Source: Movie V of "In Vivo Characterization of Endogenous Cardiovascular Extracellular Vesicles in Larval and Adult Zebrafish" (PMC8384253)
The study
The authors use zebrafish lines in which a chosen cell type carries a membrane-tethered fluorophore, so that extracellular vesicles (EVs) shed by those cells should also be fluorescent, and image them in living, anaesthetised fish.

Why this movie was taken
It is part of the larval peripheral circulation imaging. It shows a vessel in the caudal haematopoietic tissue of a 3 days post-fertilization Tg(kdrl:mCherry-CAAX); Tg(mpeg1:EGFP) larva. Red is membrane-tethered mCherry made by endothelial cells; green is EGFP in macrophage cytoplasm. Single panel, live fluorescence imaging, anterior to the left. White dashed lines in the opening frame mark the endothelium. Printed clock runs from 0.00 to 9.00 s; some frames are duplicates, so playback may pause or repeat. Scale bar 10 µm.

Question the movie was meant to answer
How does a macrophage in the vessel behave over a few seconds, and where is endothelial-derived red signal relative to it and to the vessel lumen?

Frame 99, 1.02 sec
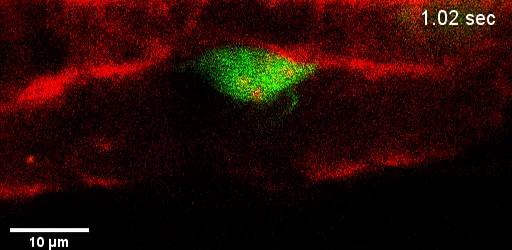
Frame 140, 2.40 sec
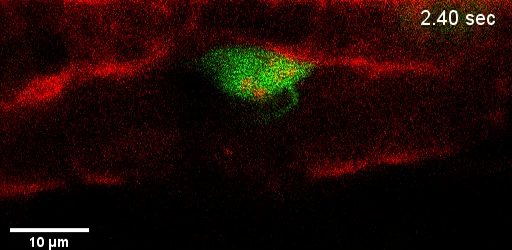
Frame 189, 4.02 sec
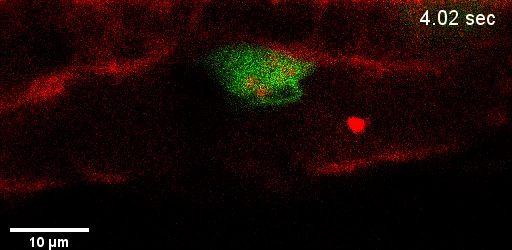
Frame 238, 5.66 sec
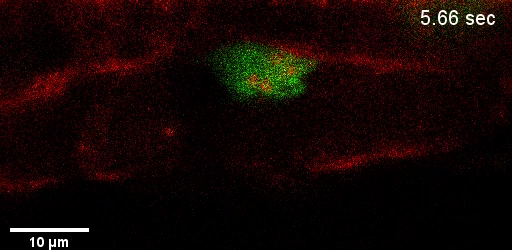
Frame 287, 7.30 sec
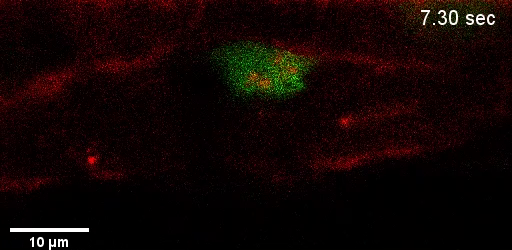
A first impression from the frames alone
A wall-attached macrophage folds a ruffle around plasma in fast flow within seconds. Seen: the thin hook becomes an arc by 2.22 to 2.60 s, folds onto the body by 4.02 to 4.10 s around a dark pocket, and the pocket flattens and is lost by about 8.4 s. Known: macropinocytic and phagocytic cups close by ruffle folding. Inference: the cell may sample plasma while blood passes at over 100 µm/s. The background asks about macrophage behaviour but does not mention a fluid-enclosing cycle. No distinct mCherry particle is in the pocket, so particle capture may not be needed. A sealed vesicle is not shown.

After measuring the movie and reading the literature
A macrophage flap folds onto itself in flow
In one zebrafish vein, a thin flap on one wall-attached macrophage folds down onto its own cell within about four seconds and briefly encloses a dark gap, which disappears about two seconds later, so lasting uptake of plasma is not shown.

This is one fold, in one cell, in one movie. The tests that plasma sampling would need (volumes, a fluid tracer, actin or PI3K inhibition, more cells) cannot be run on it.

The macrophage sits on the dorsal wall of a caudal vein with a thin GFP-filled flap in the lumen. The first reader said the flap folds onto the cell around a dark pocket that then flattens. That is in the pixels. The flap's edge is a continuous line that moves 1.8 µm in 2 s, fastest about 1.3 µm/s, and merges with the cell. Contact begins at the free tip at 4.0-4.3 s and proceeds to the hinge by about 6 s. Flow runs leftwards: one bright particle at about 170 µm/s, and a weak correlation in 9 of 9 one-second bins. The flap is thus hinged upstream and opens downstream.

The pocket does not last to 8.4 s. Its green level is 0.30 of the body at 4.25 s and matches the body by 6.5-6.8 s; its section falls from 2.2 µm² to nothing by 5.75 s. Bleaching does not explain this, because the 4.25 s data dimmed to the 6.5 s level still show it. Focal drift is less secure. Tissue stays registered during the fold, but correlation dips near 6 s, and an internal red spot brightens about two-fold relative to the wall between 4 and 7 s.

No particle capture was seen. Strong transient red spots appear in 0 of 119 frames in the open bay, against 13 of 119 in the lumen. Weak transients in the pocket (9 of 76 frames) mostly lie by a static red spot, and five body boxes give more, although one quiet box gave none.

The cause is untested. A ruffle that folds back and collapses fits best, about even odds. Ruffles in culture do this when Rac1 is switched off or PI3K is blocked. Flow bending, a vesicle leaving the plane and axial drift remain.

The paper already shows the main event: Figure 1D, 'a macrophage protrusion moves toward the cell body', with EV capture suggested. In the parts I read it does not describe the pocket, its closing order or its loss. Motile luminal protrusions are known in mouse Kupffer cells. What is left as new is a short description of one fold in flowing blood.

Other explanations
The readings below, with the leading one at 50%, sum to 100%.

(1) Flow bending as the main driver, 18%. For: the flap is hinged upstream and lies down downstream. Against: leftward flow was found in all 9 one-second bins and the moving-spot count (2.5-8.5 per frame) has no peak confined to the fold, so steady flow alone does not explain why it folds at 3-4 s; no visible flutter. It may act together with the leading reading.

(2) Sealed macropinosome that shrank or left the plane, 15%. For: ruffle closure is the known route. Against: gradual fill-in, no vesicle seen afterwards. Untestable without volumes or dextran.

(3) Axial drift through a curved sheet, 13%. For: arc brightens as it approaches, internal red spot brightens relative to the wall between 4 and 7 s, correlation dip at 5.8-6.4 s. Against: high correlation and little lateral movement during the fold itself; steady spot size. Sensitivity to small axial shifts was not calibrated.

(4) Capture of an EC-EV, 3%. Against: 0 of 119 frames with a strong spot in the open bay, and pocket transients no more frequent than beside other static spots. Dim EVs would be missed.

(5) Bleaching or display scaling, 1%; rejected by the dimming test.

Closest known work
PMC8384253 (source; opened in part): same fold, reported in one phrase. Left as new: pocket, tip-to-hinge contact, loss within 2.5 s, downstream-facing mouth.

PMC8042924 (opened, extracts): RPE1 cells; ruffles fold over, buckle and collapse into bright compact structures when Rac1 is switched off, some leading to cup closure. Nearest in mechanism. Differs: culture, optogenetics, no flow, not macrophages.

PMC8355319 (opened, extracts): cultured macrophages; ruffles close into macropinosomes, and under a PI3K inhibitor apparently closed ruffles shrink back. Differs: inhibitor, 3D, no flow.

PMC9525399 (opened, extracts): nearest in setting; mouse Kupffer cells with highly motile protrusions into the sinusoid that catch particles. Differs: species, 2 s frames, particles, no fluid pocket described in the passages read.

References 24 and 28 of the source, cited for macrophage EV capture, were not found by search and not opened. Ten searches found no report of such a pocket in an intravascular macrophage; this covers open-access titles and abstracts only.

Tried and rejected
My first search for red cargo was inadequate: it took only the brightest spot in a box that held a static internal spot, so a dimmer entering spot would have been missed. It is replaced by a transient-only test with lumen and body controls. The pocket shows 9 of 76 frames above 18 against 0 of 76 in one quiet body box, which looked like a signal; 6 of the 9 lie within 4 px of the box's left edge beside a static spot, and five other body boxes give more, so it is not taken as cargo.

An internal-spot contrast rising from 1.2 to about 5 is not usable, since the dark lumen enters the box as the body retracts; the wall-normalised peak still rises about two-fold and is counted for focal drift.

Bleaching as the cause: rejected. Rough 3.4 px drift: mostly later than the fold on regional registration. Fixed-window pocket minima after 7 s: discarded, the window overlaps the cell edge. Minimum values of the body control windows fell from 0.59 to 0.21 and are unusable; their means are stable. Nearest-spot matching gave no flow direction. Flow speed by correlation is leftward in 9 of 9 bins but weak.

